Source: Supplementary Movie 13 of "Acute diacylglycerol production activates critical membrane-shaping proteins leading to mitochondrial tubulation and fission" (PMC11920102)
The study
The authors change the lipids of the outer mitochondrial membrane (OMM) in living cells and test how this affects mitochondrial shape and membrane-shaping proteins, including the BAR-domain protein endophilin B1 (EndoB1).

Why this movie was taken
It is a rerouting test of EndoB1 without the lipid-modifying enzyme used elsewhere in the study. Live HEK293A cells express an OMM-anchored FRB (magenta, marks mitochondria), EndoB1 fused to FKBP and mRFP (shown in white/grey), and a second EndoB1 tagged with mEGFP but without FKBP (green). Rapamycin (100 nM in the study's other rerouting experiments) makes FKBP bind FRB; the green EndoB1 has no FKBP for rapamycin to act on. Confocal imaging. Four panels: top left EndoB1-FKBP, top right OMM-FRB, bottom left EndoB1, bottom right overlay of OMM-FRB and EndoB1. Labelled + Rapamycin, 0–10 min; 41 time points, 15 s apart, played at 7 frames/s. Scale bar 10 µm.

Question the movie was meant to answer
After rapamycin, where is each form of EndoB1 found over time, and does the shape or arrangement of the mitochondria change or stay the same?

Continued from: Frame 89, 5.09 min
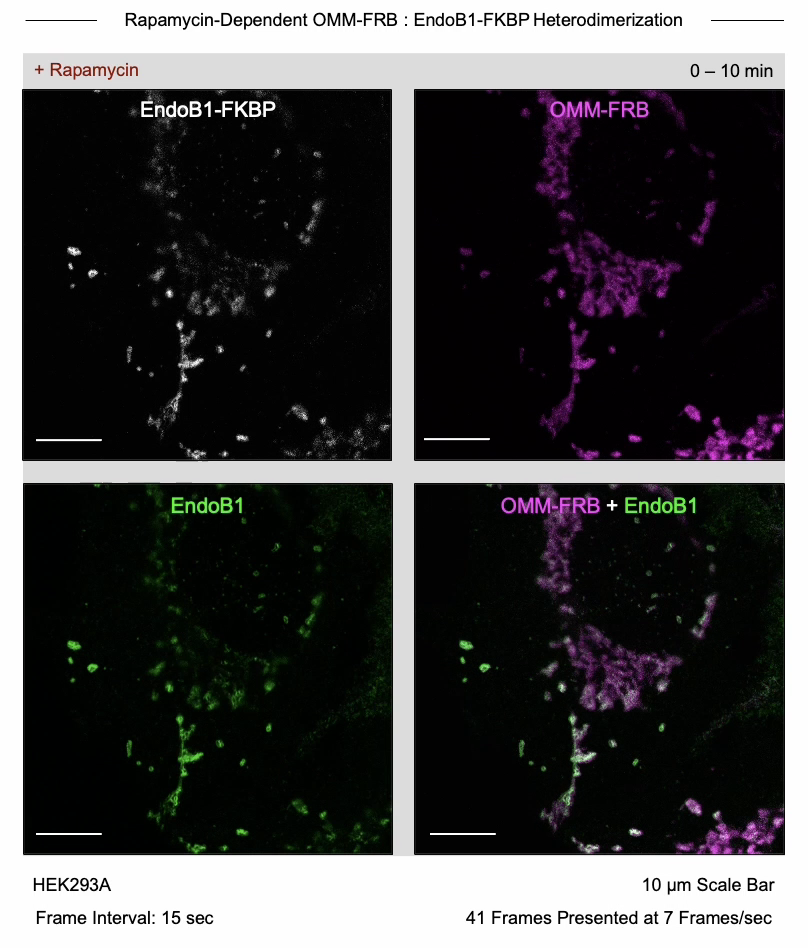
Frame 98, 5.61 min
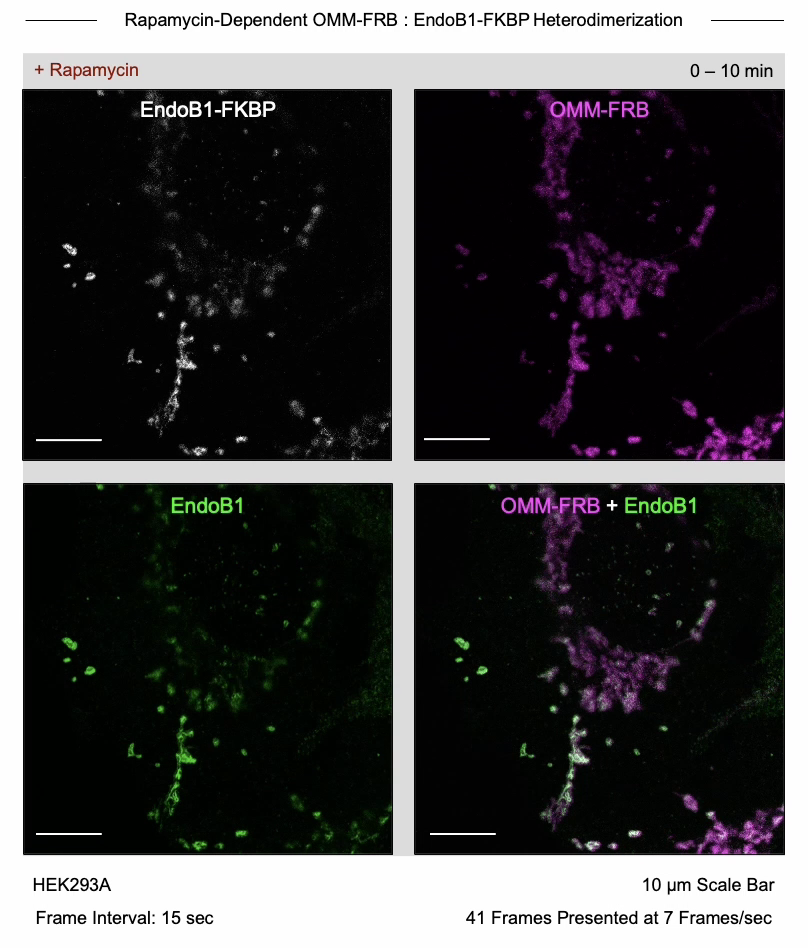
The mitochondria are pulling out very thin membrane tubules while the EndoB1 coat stays at its plateau. By about 5.4 min the strand sends a fine, straight FRB-marked thread sideways beside its blunt branch, and by 5.61 min only a short stub is left, so it retracted or left the focal plane. At 5.61 min a similar thread runs from the lower end of the nuclear arc toward the perinuclear network. On the strand's thread EndoB1 is only about a third as strong relative to FRB as on the strand itself; on the arc's thread EndoB1-FKBP is faint and untethered EndoB1 scarcely visible. They are therefore unlikely to be tubules moulded by a dense EndoB1 scaffold. In other cells, the kinesin KIF5B draws out and retracts such tubules along microtubules (PMC7478960), which would fit here.

The strand's side branch shortens into a thick wedge, and the small rod beside it bends into an angular shape. The perinuclear network keeps its position and sparse coat, its tubules still drawn into lobes. Neither EndoB1 form visibly returns to the cytosol, and the neighbouring cell's untethered EndoB1 remains diffuse.

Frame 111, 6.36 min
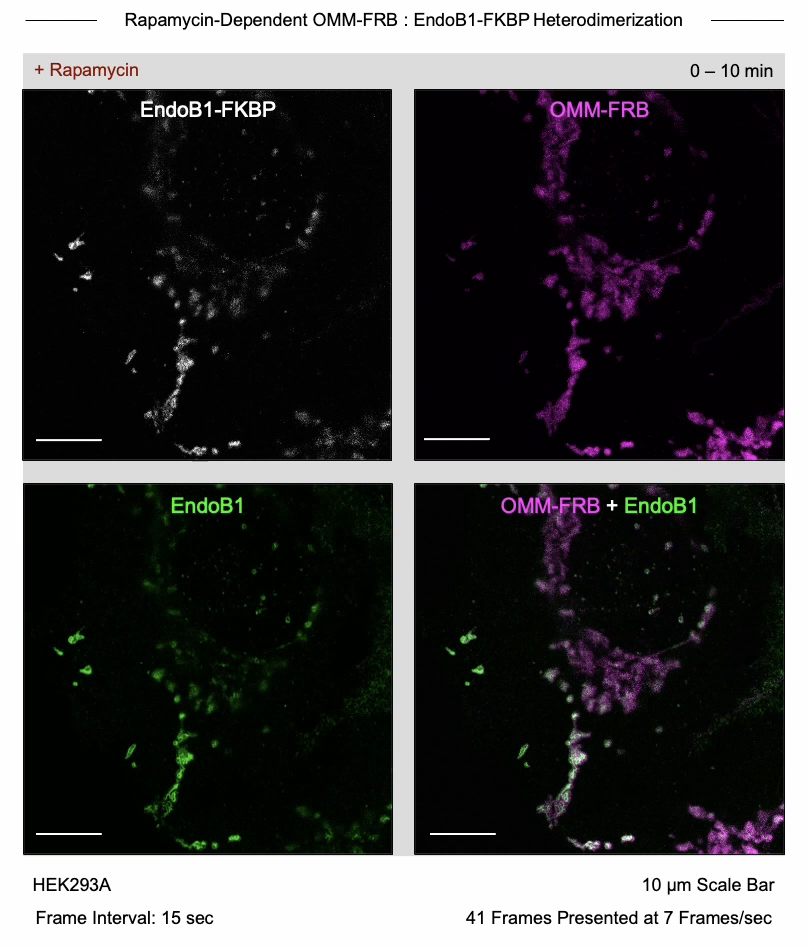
Mitochondrial membrane is being drawn into a lasting thin tubule between the nuclear arc and the perinuclear network. The thread seen at 5.61 min persists and lengthens along the nuclear edge, and by 6.36 min its FRB signal reaches the network. Both EndoB1 forms now trace it, untethered EndoB1 becoming visible after FRB had already marked the thread. That order suggests membrane was pulled out first and the coat spread or followed onto it, as motor pulling along microtubules would produce. EndoB1 could still help stabilise it, and the movie cannot settle this. Whether the thread has fused with the network or only touches it is also unresolved.

The largest peripheral rod swings crosswise by about 5.84 min, then ends with a fine tip, while the angular rod beside the strand straightens into a narrow, hollow outline. The strand's side branch is now a rounded swelling on its axis, so the strand looks like a thick, beaded column. The perinuclear network keeps its sparse coat and position but remains more compact than before recruitment, and neither EndoB1 form visibly returns to the cytosol.

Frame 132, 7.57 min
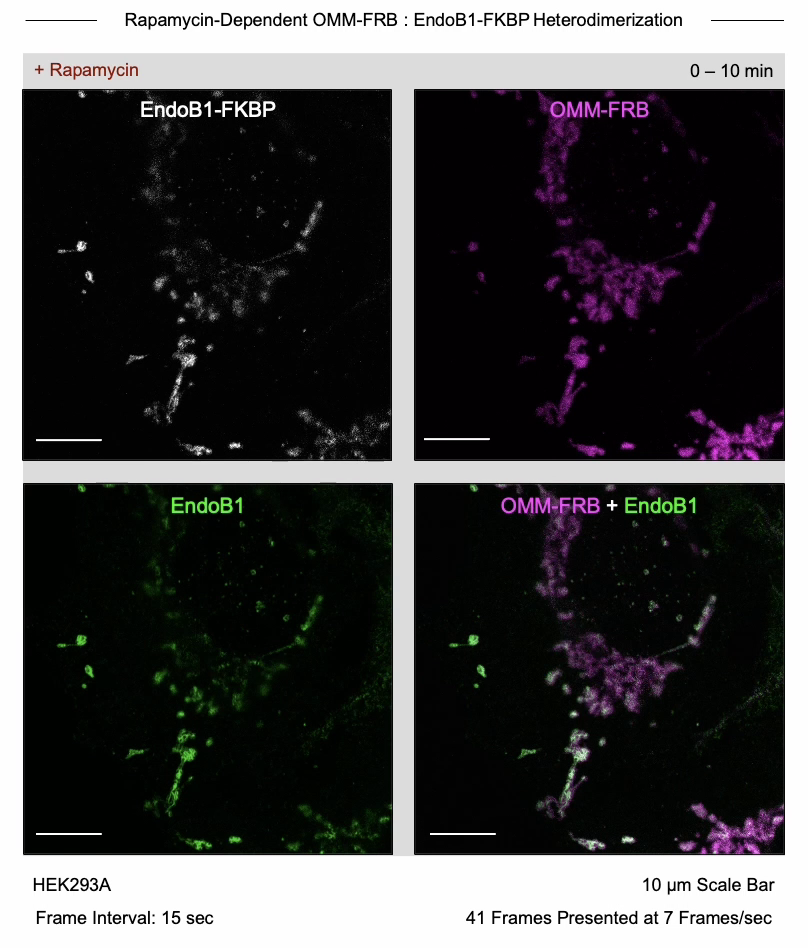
The tethered EndoB1 coat remains on the outer membrane, and the thin tubule between the nuclear arc and the perinuclear network has now lasted about two minutes. FRB marks it, and both EndoB1 forms have become easier to see on it. Meanwhile the arc, a row of short segments at 6.36 min, comes to look like one straighter, continuous rod by 7.57 min. Fusion, end-to-end alignment or movement into focus could each explain this.

The strand sends out another fine side thread around 6.6–6.8 min, gone by 6.94 min, when a second one leaves its lower part; this becomes a short, FRB-rich branch with little EndoB1. Such brief threads fit motor-driven pulling better than stable scaffolding. At the strand's upper end, a bead stays linked by a thin FRB-marked neck and then stands alone once the neck disappears, which looks like fission, though an unresolved neck could persist. The lower part opens into narrow, nearly parallel coated outlines.

The largest peripheral rod becomes compact, then joins its small neighbour by a narrow neck, continuing the loss of separate bodies. The perinuclear network stays sparsely coated and in place, yet goes on tightening: its tubules are now thick lobes with few gaps. Neither EndoB1 form visibly returns to the cytosol.

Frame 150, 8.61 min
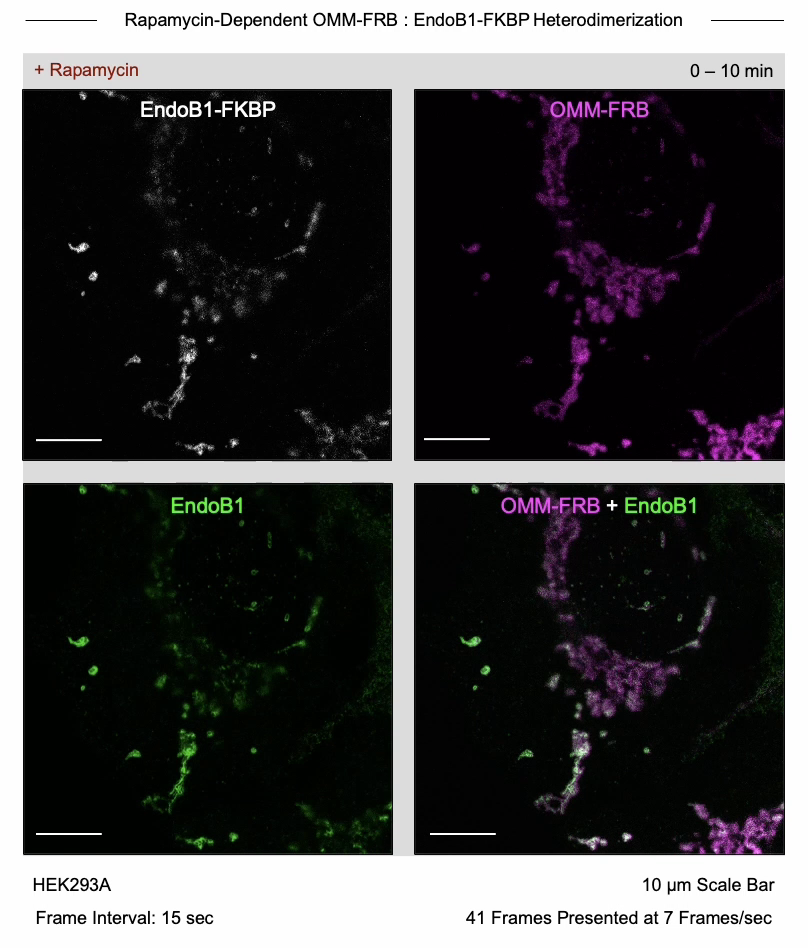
The thin tubule drawn from the nuclear arc is now pulling back, while both EndoB1 forms stay tethered to the outer membrane. It spans almost the whole gap until about 8.3 min; its tip then parts from the perinuclear network, and within about one 15 s interval it shortens markedly, leaving by 8.61 min a tapering tail on the arc that still carries FRB and both EndoB1 forms. A motor letting go, followed by recoil under membrane tension, would explain so sudden a change. EndoB1 on the tubule was at least as clear as earlier when it recoiled, which weakens the idea that the coat had stabilised it. A durable fusion with the network also looks unlikely, although the outer part could have left focus.

In the strand, the parallel coated outlines close into one narrow, beaded chain and the side branch disappears. Its far end opens into a ring, which FRB marks as well as EndoB1, so the mitochondrion itself has probably curled or looped there. The joined peripheral rod bends but stays joined, and the rod beside the strand becomes compact. The perinuclear network keeps its position, sparse coat and lobed form, and neither EndoB1 form visibly returns to the cytosol.

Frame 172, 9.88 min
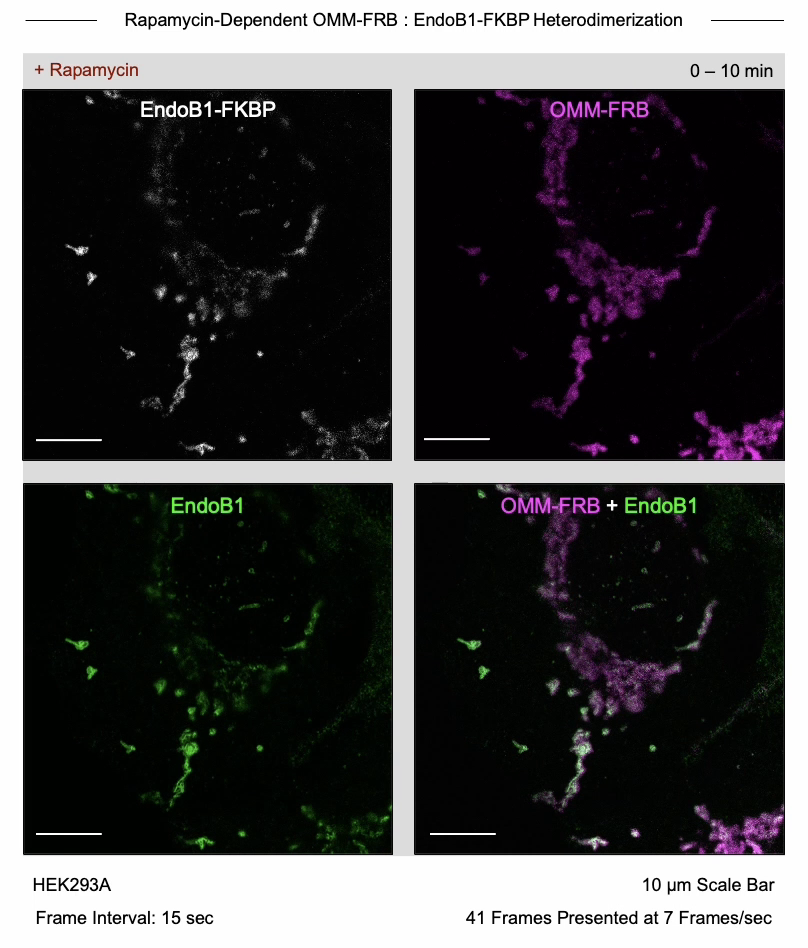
The outer membrane still holds both EndoB1 forms as the recording ends, about nine minutes after docking began, and neither visibly returns to the cytosol. Untethered EndoB1 therefore stays where tethered EndoB1 is, as expected if the two remain associated, while the neighbouring cell keeps its diffuse pool.

Changes within this interval are small. The nuclear arc keeps a short foot where its thin tubule had been, without regrowing a lasting bridge to the network. The ring at the strand's far end narrows into a hook, so that curl was reversible, or tilted out of focus. The joined peripheral rod ends in a fine tip, and its rounded neighbour briefly shows a tail before becoming compact.

The remodelling that followed docking is kept, however. The peripheral rods remain a few large bodies, the strand one thick column cut off from the network, and the network a packed, lobed mass rather than a mesh of slender tubules. No EndoB1-coated tubules grow out in numbers. In this cell, bringing EndoB1 to the outer membrane is followed by rapid compaction and joining of mitochondria, not by general tubulation.

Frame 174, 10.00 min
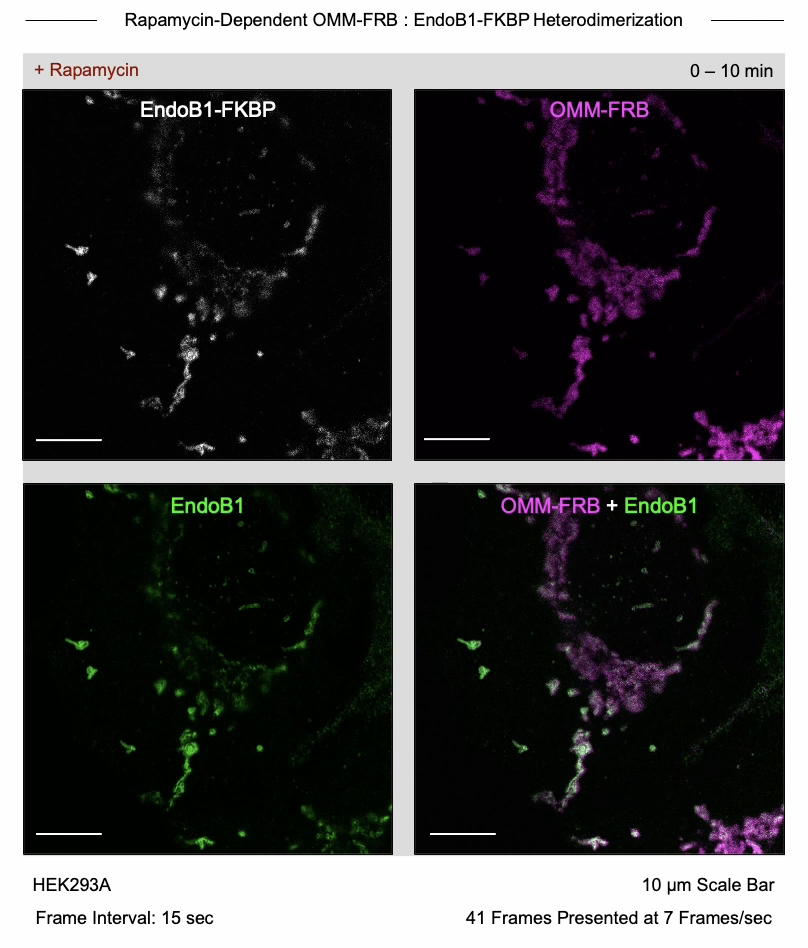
Neither EndoB1 pool nor the mitochondria visibly change in these last seconds. The interval is shorter than the 15 s between acquisitions, so it holds no new time point and cannot count as further evidence of stability.

The final state is that EndoB1-FKBP remains on the outer membrane and untethered EndoB1 remains with it, on the strand, the nuclear arc and the isolated bodies. Shared localisation fits mixed dimers or co-assembly, but does not tell these apart from direct membrane binding by the untethered form. The FRB-rich mitochondria at the field's lower edge, like the perinuclear network, carry only a modest coat for their FRB, which again suggests that EndoB1 supply or access, not anchor number, limits loading. Those mitochondria, in a second cell, are also clumped and thick where slender tubules lay before recruitment. EndoB1 recruitment without the lipid-modifying enzyme has therefore been followed by remodelling in both recruited cells: tubules shortened, thickened and drew together, while EndoB1-rich tubules did not spread from them.

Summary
Rapamycin bridges EndoB1-FKBP to FRB on the mitochondrial outer membrane. Both EndoB1 pools are cytosolic at first. By 0.87 min both appear on mitochondria, and by about 1.6 min the visible EndoB1-FKBP haze is almost gone. Untethered EndoB1 clears more slowly, mostly by 2 min and levelling at about 3 min. It has no FKBP, so it probably arrives by dimerizing or assembling with tethered copies; EndoB1 forms homodimers in related HEK cells (PMC4845016). Both forms stay on mitochondria to 10 min. A presumed neighbouring cell, with little FRB or EndoB1-FKBP, keeps its untethered EndoB1 diffuse.

The mitochondria are steady until docking, then remodel within about a minute. The strand's slender tubules collapse into one thicker column and it separates from the network; FRB-traced length there falls from about 50 to 30 µm by 1.6 min and 22 µm by the end. Separate bodies in the left periphery fall from about 13 to 4 by 4.6 min as some join. The perinuclear network packs into lobes more slowly, and a second recruited cell's tubules clump too. A few thin threads extend and recoil.

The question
For location, the movie answers clearly: both forms are cytosolic at 0 min, share mitochondria by 0.87 min, and are still there at 10 min. It shows co-recruitment, but not whether this occurs by dimerization, larger assemblies or direct membrane binding.

For mitochondrial shape, the answer is that it changes, quickly and lastingly: tubules shorten, thicken, join and draw together, though the organelles keep their broad positions. EndoB1-rich tubules do not become widespread. In the study's movie with the lipid-modifying enzyme, EndoB1 instead gathers in bright patches and thin tubules on rounded mitochondria. The steady period before docking and the timing in two cells make recruitment the likely trigger. There is no inert FKBP control, so an effect of rapamycin or of FKBP–FRB crosslinking itself is not excluded, and focal drift may add to the loss of peripheral bodies.

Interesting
1. Peripheral rods and the strand carry strong EndoB1 despite weaker FRB, whereas the FRB-rich network stays sparsely coated. Limited EndoB1 may be captured first by accessible mitochondria, or diluted among many anchors. I am confident of the pattern, less so of the cause. Varying the EndoB1-FKBP:FRB ratio, and photobleaching coated mitochondria to measure exchange, would test this.

2. Coated mitochondria meet, join and do not come apart. An EndoB1-FKBP dimer carries two tags and might tie FRB on facing mitochondria; the BAR coat or true fusion are alternatives. I am confident that bodies join, but the mechanism is a guess. Monomeric FKBP-mRFP, a dimerization-deficient EndoB1, a matrix photoactivation fusion assay and electron microscopy would separate these.

3. Thin tubules carry FRB with relatively little EndoB1 at first. The one between arc and network lasts from about 5.6 to 8.4 min, gains EndoB1 after it forms, then recoils. Motor pulling seems likely, with EndoB1 following the membrane. My confidence is moderate. Microtubule depolymerization, kinesin inhibition and a membrane-bending-deficient EndoB1 would test this.

